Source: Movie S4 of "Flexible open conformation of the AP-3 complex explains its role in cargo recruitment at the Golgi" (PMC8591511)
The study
The authors purify the full-length AP-3 complex from budding yeast, examine its structure by cryo-EM, and use reconstituted membranes to test what its binding to membranes depends on.

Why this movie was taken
It is one of a series in which AP-3 is added to artificial membranes of different composition. There are no cells. The membrane is a flat, polymer-supported lipid bilayer made of DOPC (dioleoyl-phosphatidylcholine). Purified AP-3 carries GFP on its Apl6 subunit and is labelled with a far-red anti-GFP nanobody (the movie legend says Atto647, the main text says Dy647). The single greyscale panel shows this dye by TIRF microscopy, which detects fluorescence at or very near the membrane surface; spots are candidate labelled AP-3, at single-molecule sensitivity. The legend gives a recording of 15 s; the file has 455 frames and no clock is visible in the frames supplied. Scale bar 5 µm. The legend cites Figure 3A a, probably meaning 7A a.

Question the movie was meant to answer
Does labelled AP-3 appear on this membrane, and if so, how many spots are there and how do they behave over time?

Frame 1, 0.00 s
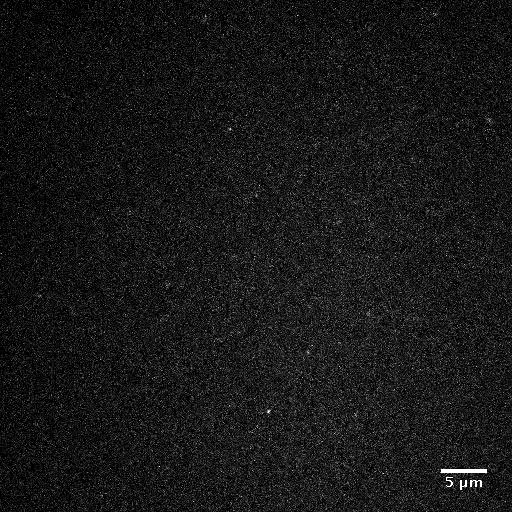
AP-3 is a four-subunit adaptor (Apl5, Apl6, Apm3 and Aps3) that, in yeast cells, collects membrane proteins at the Golgi and packs them into vesicles bound for the vacuole. Adaptors of this family are generally held on membranes by several weak contacts made together: sorting signals in cargo tails, the GTPase Arf1 in its GTP form and, for many of them, acidic lipids such as phosphoinositides. The bilayer here, as described, offers none of these. DOPC is zwitterionic, with no net charge, so the experiment asks how much AP-3 settles on plain lipid, the baseline for judging richer membranes.

At the start, the membrane is almost bare of labelled AP-3. Across a field of roughly 56 µm, two compact spots stand clearly above the noise, one of them in the close-up, and a handful of fainter ones are uncertain. Because TIRF favours dye close to the surface, AP-3 free in solution should add mostly diffuse haze. Each clear spot could be a single complex, a small aggregate or nanobody without AP-3, held by lipid or by a bilayer defect. One frame cannot tell lasting attachment from a brief touch; whether the spots persist, move or vanish will help.

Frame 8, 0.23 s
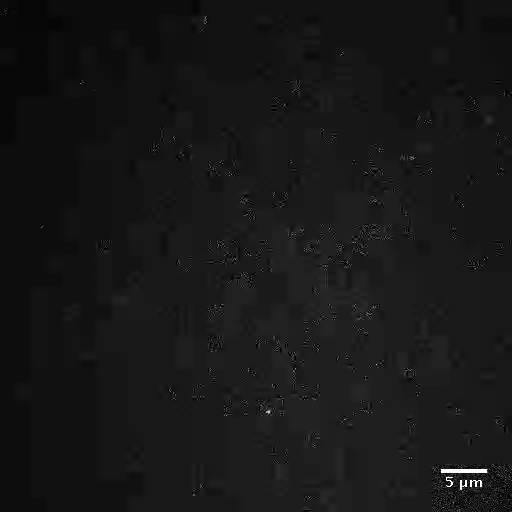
The membrane stays nearly bare, with no build-up of labelled AP-3 over this quarter-second. The few lasting spots are fixed in place: both bright starting spots are detectable in every frame up to 0.20 s, and about ten fainter ones return at the same positions, including single spots near the left and right edges and two near the upper edge, so these are real emitters and not noise, as the first note left open. One, up and to the right of the brightest, matches it in brightness for much of the interval. The emitters vary in brightness from frame to frame, as so few photons would make them do, and none leaves.

A complex riding on fluid DOPC lipid (roughly 1 µm²/s or more in many supported bilayers) would wander about 1 µm in this time. Their fixed positions therefore suggest material stuck at defects or on the support, although the polymer could slow lipids. Other spots last only a frame or so, perhaps brief touches.

In the latest frame compression has erased faint signal, so the missing spots there are not evidence of AP-3 leaving.

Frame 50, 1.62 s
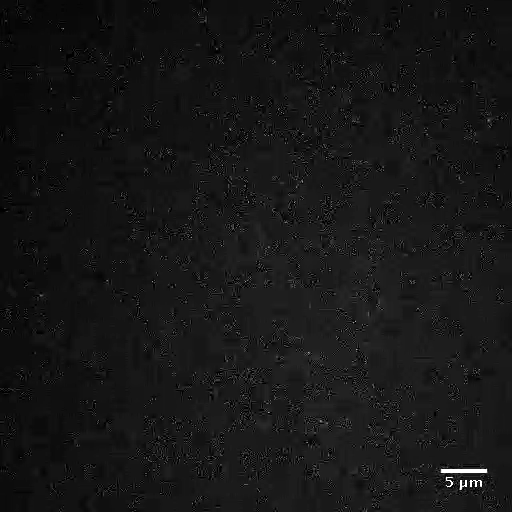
The labelled complex still does not accumulate on plain DOPC: the bilayer stays almost empty and the same fixed emitters supply its signal. From 0.23 to about 0.8 s the file holds a nearly unchanged picture, so that stretch can report neither landings nor departures. The emitter that looks brighter by 0.69 s is the neighbour about 15 µm up and to the right of the brightest starting spot. It was already there at 0.00 s, so it is a resident and not a complex landing from solution. It is strong from 0.93 to 1.39 s and dim at 1.62 s, always at one point. Freely diffusing lipid would have carried it well over 1 µm, so it is probably held at a defect or by the support.

The brightest starting spot fluctuates too and is weak at 1.62 s, but still rises above the local noise at its old position, so no release is shown. Emitters near the field's right and left edges and the second bright starting spot also persist in place. The speckle spreading at 1.16 s is camera noise returning as compression changes, not binding.

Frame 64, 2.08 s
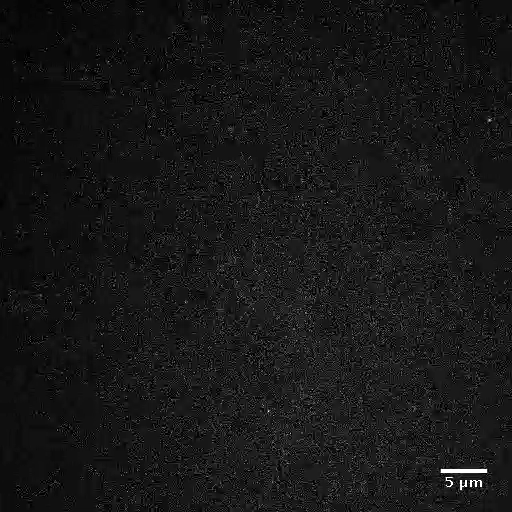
Plain DOPC still gathers no standing population of labelled AP-3, and the emitters that seem to come and go are mostly residents brightening and dimming. The neighbour of the brightest starting spot, weak at 1.62 s, is bright from 1.69 to 2.05 s at its old point and falls close to the noise at 2.08 s. Since it was present at the start, this is a label fluctuating at one site and not a separate visit. Dye blinking or slight changes in height could cause the drop, but one dim frame in noise this strong cannot show release.

The brightest starting spot, about 15 µm away, stands out at 1.78 s, weakens by 1.92 s and is clear again by 2.02–2.08 s. It too stays above the local noise, so its weak frames need no departure or recapture. The emitter near the right edge also stays fixed while fluctuating. A fainter emitter about 7 µm up and to the right of the neighbour becomes detectable near 1.95 s, perhaps a new contact. None shows the wandering expected of a complex carried by fluid lipid.

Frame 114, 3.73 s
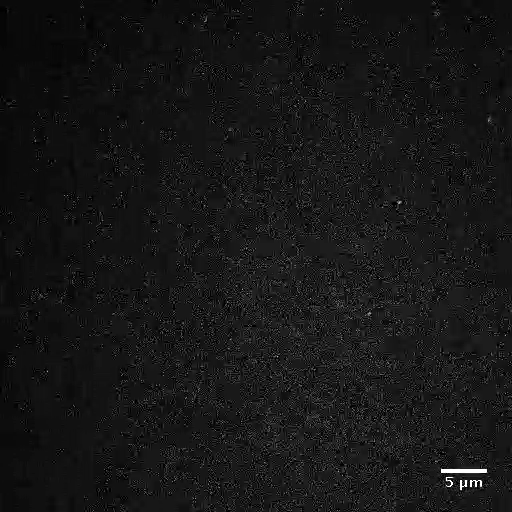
Labelled AP-3 still does not build up on plain DOPC, but one emitter now makes a clean, brief visit. About 7 µm above the second bright starting spot, at a site with no earlier signal, a label lights abruptly at 2.91 s, shines as strongly as the residents in every frame through 3.24 s, and is gone by 3.27 s. It does not move, whereas a complex on lipid diffusing at about 1 µm²/s would typically have strayed about 1 µm. The sharp onset and end suit a complex or free nanobody arrested on the surface for a third of a second and then leaving, though a dye bleaching or entering a dark state would end the trace the same way.

A weaker emitter seen from about 2 s lasts until about 2.7 s. Another site, upper right of centre, begins to light near 3.2 s and is brightest at 3.73 s. The residents stay: the brightest starting spot, low in the field, fluctuates in place and is weak only in the last frame, and its neighbour about 15 µm away is still at its old site. Spots near the upper and right edges also keep their positions.

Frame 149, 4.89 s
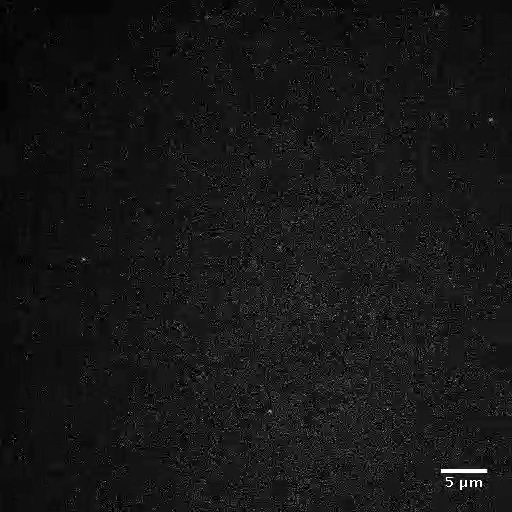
Plain DOPC still collects no growing population of AP-3, but one new emitter settles. About 6 µm from the left-edge label, at a site with no lasting signal before, light appears near 3.80 s, comes and goes weakly, then is strong from 4.23 to 4.89 s without moving. That suits a complex or nanobody landing and being held, though a resident dye leaving a dark state would look the same. Held within a few tenths of a micrometre for most of a second, it moves at least tenfold more slowly than typical fluid lipid, so it is probably stuck.

The other changes come from residents. The neighbour of the lower starting spot swings to its brightest at 4.69 s and is weak at 4.89 s. The lower spot itself is bright at 3.93 s, weaker at 4.30 s and clear at 4.89 s. The emitter bright at 3.73 s falls to faint signal at the same site. Such frame-to-frame swings at fixed sites suit photon noise as well as blinking, and mean that counting bright spots as arrivals and dim ones as losses would overstate AP-3 turnover.

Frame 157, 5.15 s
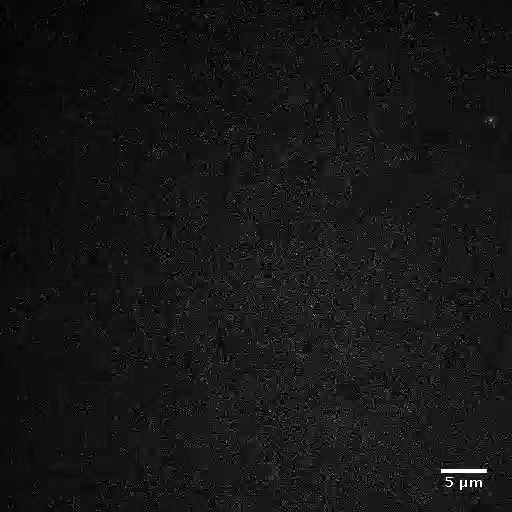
AP-3 still gains no foothold on plain DOPC, and the newcomer near the left edge drops out: strong through 4.89 s, it falls within a single frame to near background at 4.92 s and shows only weakly at 5.06–5.09 s. A one-step end is what release, bleaching or a dark state of one label would give, after about 0.7 s of strong signal.

The lower emitter fluctuates, bright at 5.02 and 5.12 s, weak at 4.99 s and halved at 5.15 s, always at one point. It remains above the local noise in each of these frames, so it need not switch off. With few photons per frame and heavy compression, a steadily lit, stuck label could look like this; slight blinking is possible but not required. Its neighbour, weak at 4.89 s, is back at 5.12 s. The right-edge label stays bright, and a resident near the upper edge brightens at 5.12–5.15 s.

A few other spots stand out in single frames. Free AP-3 should cross the roughly 100 nm TIRF layer in about a millisecond or less, too fast to form a compact spot, so these are probably brief arrests, dye flashes or noise.

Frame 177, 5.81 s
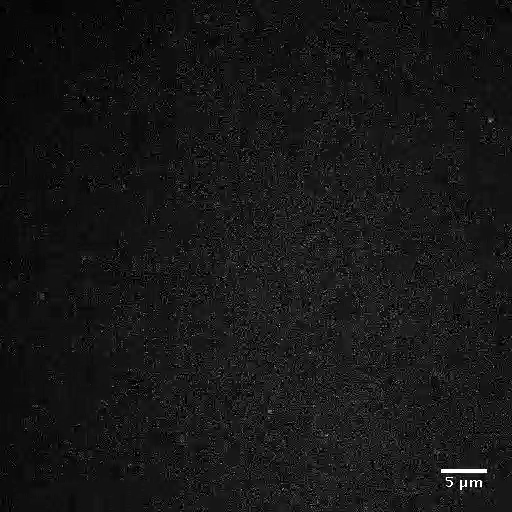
AP-3 still does not accumulate on plain DOPC, and the interval's one clear visitor stays only briefly. Near the upper edge, at a previously dark site, a label lights abruptly at 5.55 s, is among the brightest spots in the field at 5.62 s, and is gone at 5.68 s, a stay of about 0.13 s at one point. A weak contact from solution would look like this, but so would a dye flash.

The remaining signal comes from held labels. The lower emitter stays detectable throughout, weaker at 5.58 s. Its neighbour about 15 µm away is clear at 5.25 and 5.72 s and lost at 5.81 s. The right-edge label is undetected in one frame, 5.48 s, while the lower one is bright. This rules out a shared focus or laser change, but it does not prove blinking, because photon noise and compression also strike each spot separately. The left-edge label recurs, and the site that emptied at 4.92 s still flickers faintly.

Another spot, clearest at 5.39 s, lies where a faint emitter was seen in the first seconds, so it is probably a resident.

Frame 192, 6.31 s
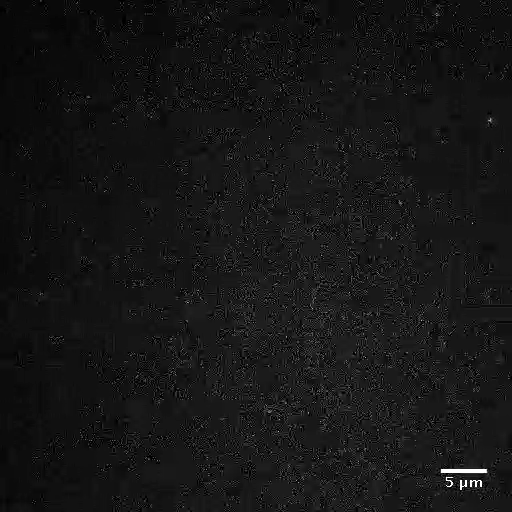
Plain DOPC still gathers no AP-3, and the interval shows almost only held labels. The lower emitter is present in every frame examined, strong at 5.98, 6.08 and 6.21 s and weaker at 6.15 and 6.31 s, always at one point. Its ups and downs are no larger than photon noise and compression could make them, so they say little about attachment. The right-edge emitter stays detectable as well.

The right-edge label has been at its site, probably without replacement, since the first frame, over 6 s. Such long residence need not mean that AP-3 binds DOPC well: if ordinary lipid held it this firmly, many sites should be occupied across the bilayer. The scarcity points to rare defects or exposed support instead.

Farther up the field, a spot clear at 5.88 and 6.15 s is the second bright starting spot, still in place. A resident near the upper edge returns at 6.31 s. The site near the left edge that emptied at 4.92 s shows weak signal around 6.0–6.3 s, so something there can still emit.

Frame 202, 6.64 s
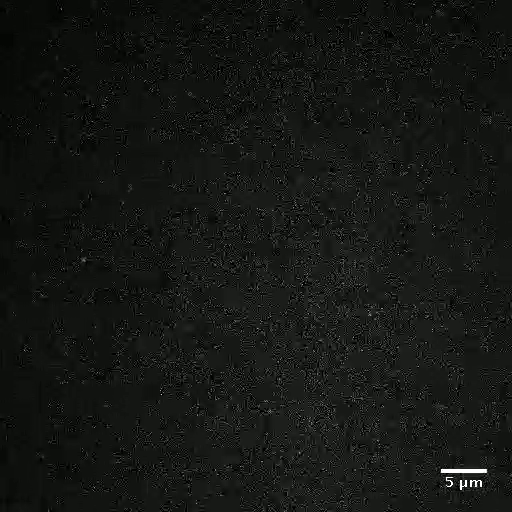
Labelled AP-3 still does not accumulate on plain DOPC, and the bright emitter now in the left part of the field is a site lighting again, not a new one. It is near background at 6.38 s, strong by 6.41 s and still at the same point at 6.64 s. This is where a label settled at about 3.8 s, was strong until 4.89 s and then flickered faintly. A return to nearly the same brightness at one spot, on a membrane with so few arrivals, suits a stuck dye leaving a dark state better than a second complex landing there, although a defect that catches material repeatedly remains possible. Carried by fluid lipid, the label would have strayed well over 1 µm since then.

The lower emitter is detectable in every frame examined from 6.38 to 6.57 s, as before. The right-edge label weakens by 6.41–6.48 s while the left emitter stays clear, so no shared laser or focus change is at work.

Both older labels are weak at 6.64 s, when the image encoding shifts across the field, so this is not evidence of release.

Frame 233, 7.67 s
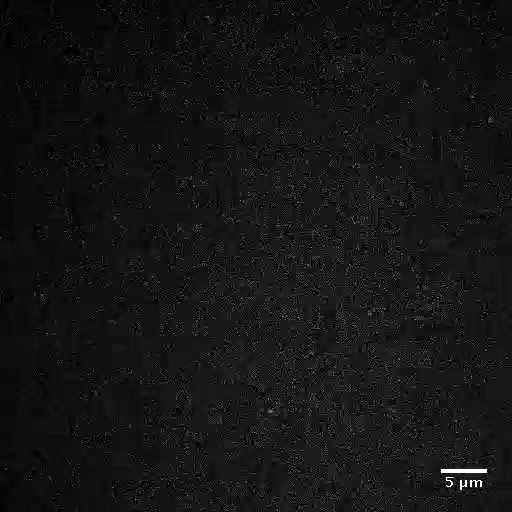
Plain DOPC still collects no standing population of AP-3. The lower and right-edge labels are clear at their old sites by 6.81 s and recur there through 7.67 s, confirming that their dimming at 6.64 s was not release. Their positions do not wander, so each probably remains stuck to a defect or the support.

The re-lit emitter in the left part of the field drops sharply after 6.67 s, shows weakly until about 6.9 s and is then gone. Its strong phase lasted about 0.3 s. Bleaching, release or a dark state would look the same.

Up and to the right of the lower label, one emitter lights abruptly at 6.84 s, is bright in each frame through 6.97 s and is last seen at 7.04 s, about 0.2 s in all, suiting a brief contact or dye flash. Another, about 2 µm away, glows at the same time and persists at 7.14, 7.33 and 7.50 s. Because both shine together between 6.84 and 6.97 s, they are two emitters and not one complex sliding on fluid lipid. The second lies where a fainter spot was seen in the first frames, so it is probably a resident lighting again after several dark seconds. The neighbour of the lower label is also still in place at 7.67 s.

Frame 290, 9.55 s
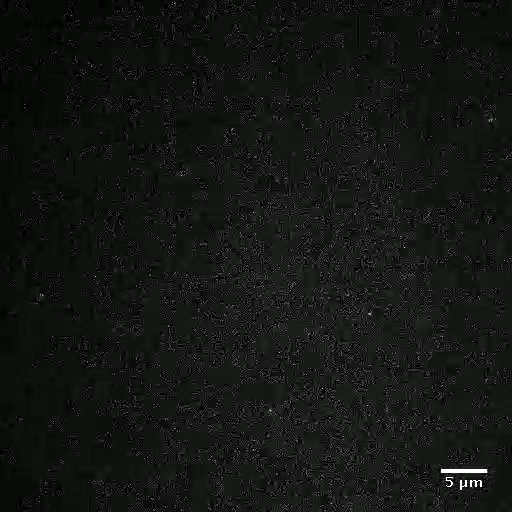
Plain DOPC still recruits no standing population of AP-3, but one held label now shows a genuine dark spell. The right-edge label, lit almost continuously since the start, sinks after 8.85 s, is indistinguishable from background for seven successive frames from 9.02 to 9.22 s, and returns at the same site at 9.25 s. Blinking of a stuck dye is the simplest cause, because release and recapture at one point within 0.3 s is unlikely on a membrane with so few arrivals. Its emission over most of 9.5 s also means that its dye bleaches slowly or the spot carries several dyes.

The lower label is bright at 8.29 s and weak, though still above the noise, at 8.59 s. Its neighbour is lit at 8.59, 9.25 and most strongly at 9.55 s. The resident that re-lit near 6.8 s is brightest at about 8.0–8.6 s and fades by 9.55 s, with no drift. Fluid lipid would typically have carried a complex 2–3 µm in two seconds.

A site near the middle lights repeatedly between about 7.9 and 9.1 s at one point. It could be a label that is held and blinks, or a sticky spot visited more than once.

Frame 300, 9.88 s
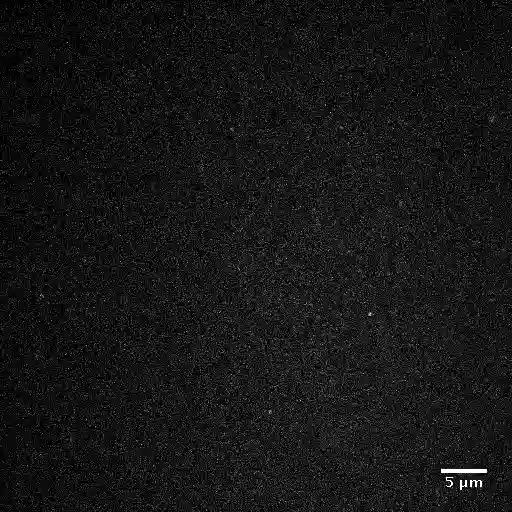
AP-3 still does not build up on plain DOPC; the interval shows only the held labels fluctuating at fixed sites. The lower label is weak but present at 9.61 s and bright from 9.78 s. Its neighbour about 15 µm away fades at 9.78 s, is lost at 9.81 s while the lower one shines, and is back at the same point, clearly brighter, at 9.88 s. A shared laser or focus change could not produce this. However, photon noise and compression also act on each spot separately, so dips this short need neither blinking nor release. A freely diffusing complex would typically have moved about 1 µm, and exchange of complexes at one sticky defect would need implausibly quick recapture on a membrane with so few arrivals.

The right-edge label is lit again after its dark spell. The left-edge label is lost at 9.75–9.85 s and clear at 9.88 s, when refreshed image encoding restores weak signal. Of two faint spots higher up at 9.88 s, one is the second bright starting spot, still in place after almost 10 s; the other is seen in that frame only.

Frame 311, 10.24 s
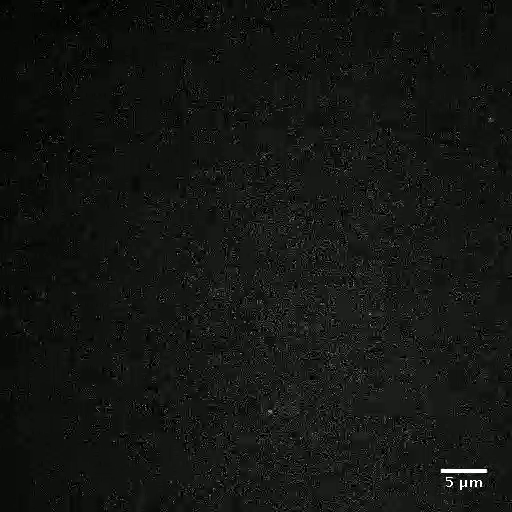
AP-3 still builds up no population on plain DOPC, and most of the signal again comes from labels already held at fixed sites. One emitter makes a short visit near the upper edge: at a dark site it lights at 10.04 s, peaks at 10.14 s, weakens at 10.18 s and is gone by 10.24 s, about 0.2 s without detectable movement. That could be a brief contact from solution ending in release, but a dye flash would look the same.

The lower label is detectable throughout, weakest at 10.01 s and bright at 10.11 and 10.24 s. Its neighbour about 15 µm away is dimmer at 9.94 and 10.11 s and clear at 10.01–10.04 and 10.18 s. Neither is lost or drifts, and such frame-to-frame changes are within what photon noise and compression could produce, so they tell us little about AP-3 affinity for the lipid.

The right- and left-edge labels also recur in place.

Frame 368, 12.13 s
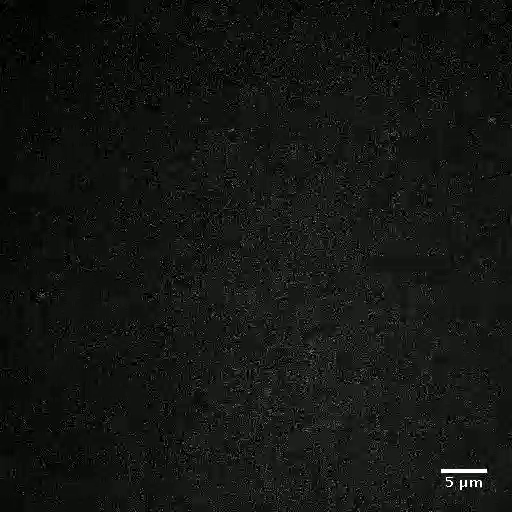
Plain DOPC still gathers no AP-3 after 12 s, and the familiar fixed sites supply most of the signal. The lower label is detectable at each time examined, brightest at 11.83 s and weakest at 12.13 s. Its neighbour about 15 µm away is bright at 10.57 s, weak at 11.50 s and lost at 12.13 s. The resident about 8 µm from the lower label, faint around 10–11 s, is clear again from about 11.5 s at its old site. Switching over a second or more at one point suits long dark states of a stuck dye, or a sticky site that loses and recaptures material. The right- and left-edge labels also recur in place.

Because these labels still emit this late, rapid bleaching is unlikely to be hiding a steady build-up, unless they carry several dyes and lone complexes bleach faster. Roughly two or three detectable emitters per 1,000 µm², many of them faint, suggest very weak binding to this lipid, though this movie alone cannot show that the added AP-3 is binding-competent.

One spot below the right-edge label stands out at 11.50 s; it could be a brief contact or a dye flash.

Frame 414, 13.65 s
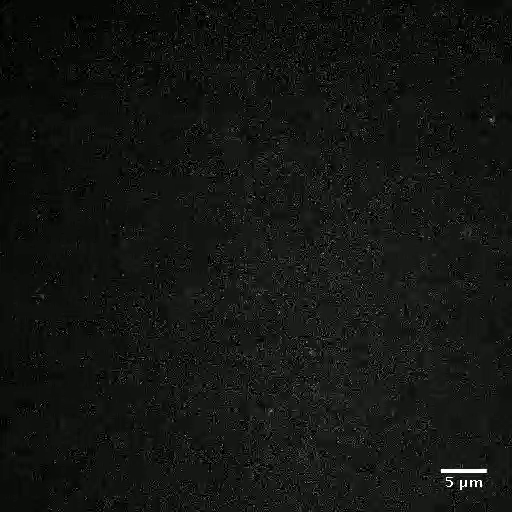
Plain DOPC still gathers no population of AP-3 as the recording nears its end. The lower label shines at its old site at 12.39 s and stays detectable, though weaker, at 12.62 and 13.15 s. The right-edge label reaches its highest brightness at 12.39 s, is faint at 13.15 s and is clear again by 13.65 s. Apart from short gaps it has been lit at one site for over 13 s, which strengthens the case for rare sticky sites over ordinary lipid binding. The resident about 8 µm from the lower label stays lit through most of the interval, and the left-edge label recurs in place. The lower label's neighbour is dimmer than before and is lost at 13.38 and 13.65 s, perhaps bleaching or blinking.

One emitter about 12 µm below the right-edge label stands out at 13.38 s, in a single frame. The faint, diffuse signal about half a micrometre away at 13.65 s is no stronger than nearby noise, and nothing bridges the two times, so this is not evidence of a complex sliding on fluid lipid. It could be a momentary contact or a dye flash.

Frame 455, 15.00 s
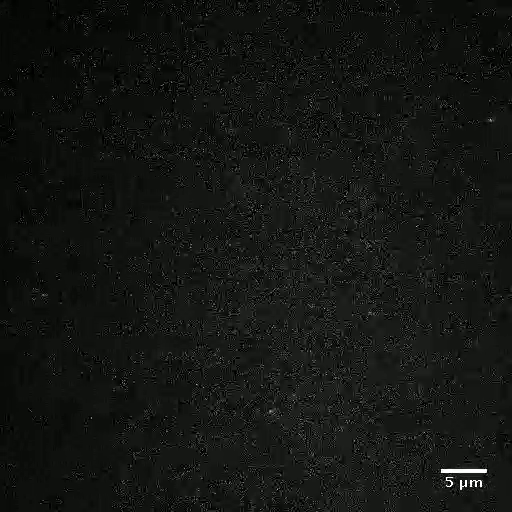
Plain DOPC ends the recording as it began, almost free of labelled AP-3, with no net build-up in 15 s. The signal at 15.00 s comes mostly from the old fixed sites. The lower label is bright at 14.11 s, weak at 14.77 s and clear at 15.00 s, in place. Its neighbour about 15 µm away shows at 13.88 s, is lost at 14.11 s and is present again, faintly, at 14.77–15.00 s. The right- and left-edge labels are also still there; apart from short gaps, both sites have emitted since the first frames. The general dimming around 14.34–14.77 s may be compression, so it says little about release.

The resident about 8 µm from the lower label is brightest at 14.01–14.11 s and remains detectable at 14.34, 14.57 and 14.77 s, fluctuating in place, so it is held and not a short contact. The spot seen below the right-edge label at 13.38 s does not return, leaving sliding unsupported.

Together this suggests that uncharged lipid alone hardly retains AP-3, with a few labels stuck at rare sites. A richer membrane that recruits the same preparation is needed to show that the protein can bind.

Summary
AP-3 sorts cargo from the Golgi toward the yeast vacuole. Related adaptors generally hold membranes through several weak contacts at once: cargo tails, Arf1-GTP and acidic lipids such as phosphoinositides (PMC8801477). The DOPC bilayer, as described, offers none of these, and labelled AP-3 built up no population on it in 15 s. At 0.00 s two spots stood out clearly.

The same few sites supplied most of the signal. About ten recur, mostly faint, and seven or eight of them are detectable in a typical frame, early and late alike. The brightest starting spot is the lower label still present at 15.00 s, and it is almost never lost; the second starting spot, the right-edge and left-edge labels and the lower label's neighbour also last throughout. Their frame-to-frame flicker has no memory from one frame to the next, as noise would give. Clearer switching occurs at a few sites: the right-edge label is dark at 9.02–9.22 s, one site near the left edge is strong at 4.2–4.9 and 6.4–6.7 s, and one resident is off for seconds. Four other labels lit abruptly at dark sites for about 0.13–0.36 s, at 2.91, 5.55, 6.84 and 10.04 s, without travelling. None showed convincing diffusion.

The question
Labelled material appears only sparsely: two or three detectable spots per 1,000 µm², fewer if only clear ones count, with no increase over 15 s. Compare 0.00, 9.88 and 15.00 s; the picture is nearly frozen from 0.23 to 0.8 s and reports nothing there. Most spots stay fixed; a few appear briefly. The movie clearly shows that spots are few and do not accumulate. It answers their behaviour only partly, because blinking, bleaching and release look alike, and it cannot show whether each spot is AP-3, an aggregate or free nanobody. The study's companion movie with Golgi-like lipids and Arf1-GTP (Movie S6) shows roughly 100 clear spots in about 740 µm², some fifty times denser, so AP-3 can evidently bind a suitable membrane. The comparison is approximate, since imaging and contrast may differ.

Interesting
First, several sites emit at both start and end. Eight shift together by about 0.2 µm, probably stage drift, so they appear fixed relative to the support. They could be bilayer defects holding protein or dye. Immobility alone does not prove this, because over half the spots in the Arf1 movie also keep their places for 15 s. Imaging before adding AP-3, with nanobody alone, and with a lipid dye would test it.

Second, one held label goes dark for about 0.2–0.3 s and returns, and several residents dim by a third to a half over the movie while the brightest barely changes. Dye blinking and slow bleaching of spots with several dyes are likely; release and recapture are possible. Changing laser power should alter blinking and bleaching, while simultaneous GFP imaging would help confirm AP-3.

Third, the four brief visits are the best candidates for weak AP-3 contacts that cargo, Arf1 or acidic lipids would prolong. My confidence is low. Arrival rates should rise with AP-3 concentration, and dwell times independent of laser power would favour release over bleaching.

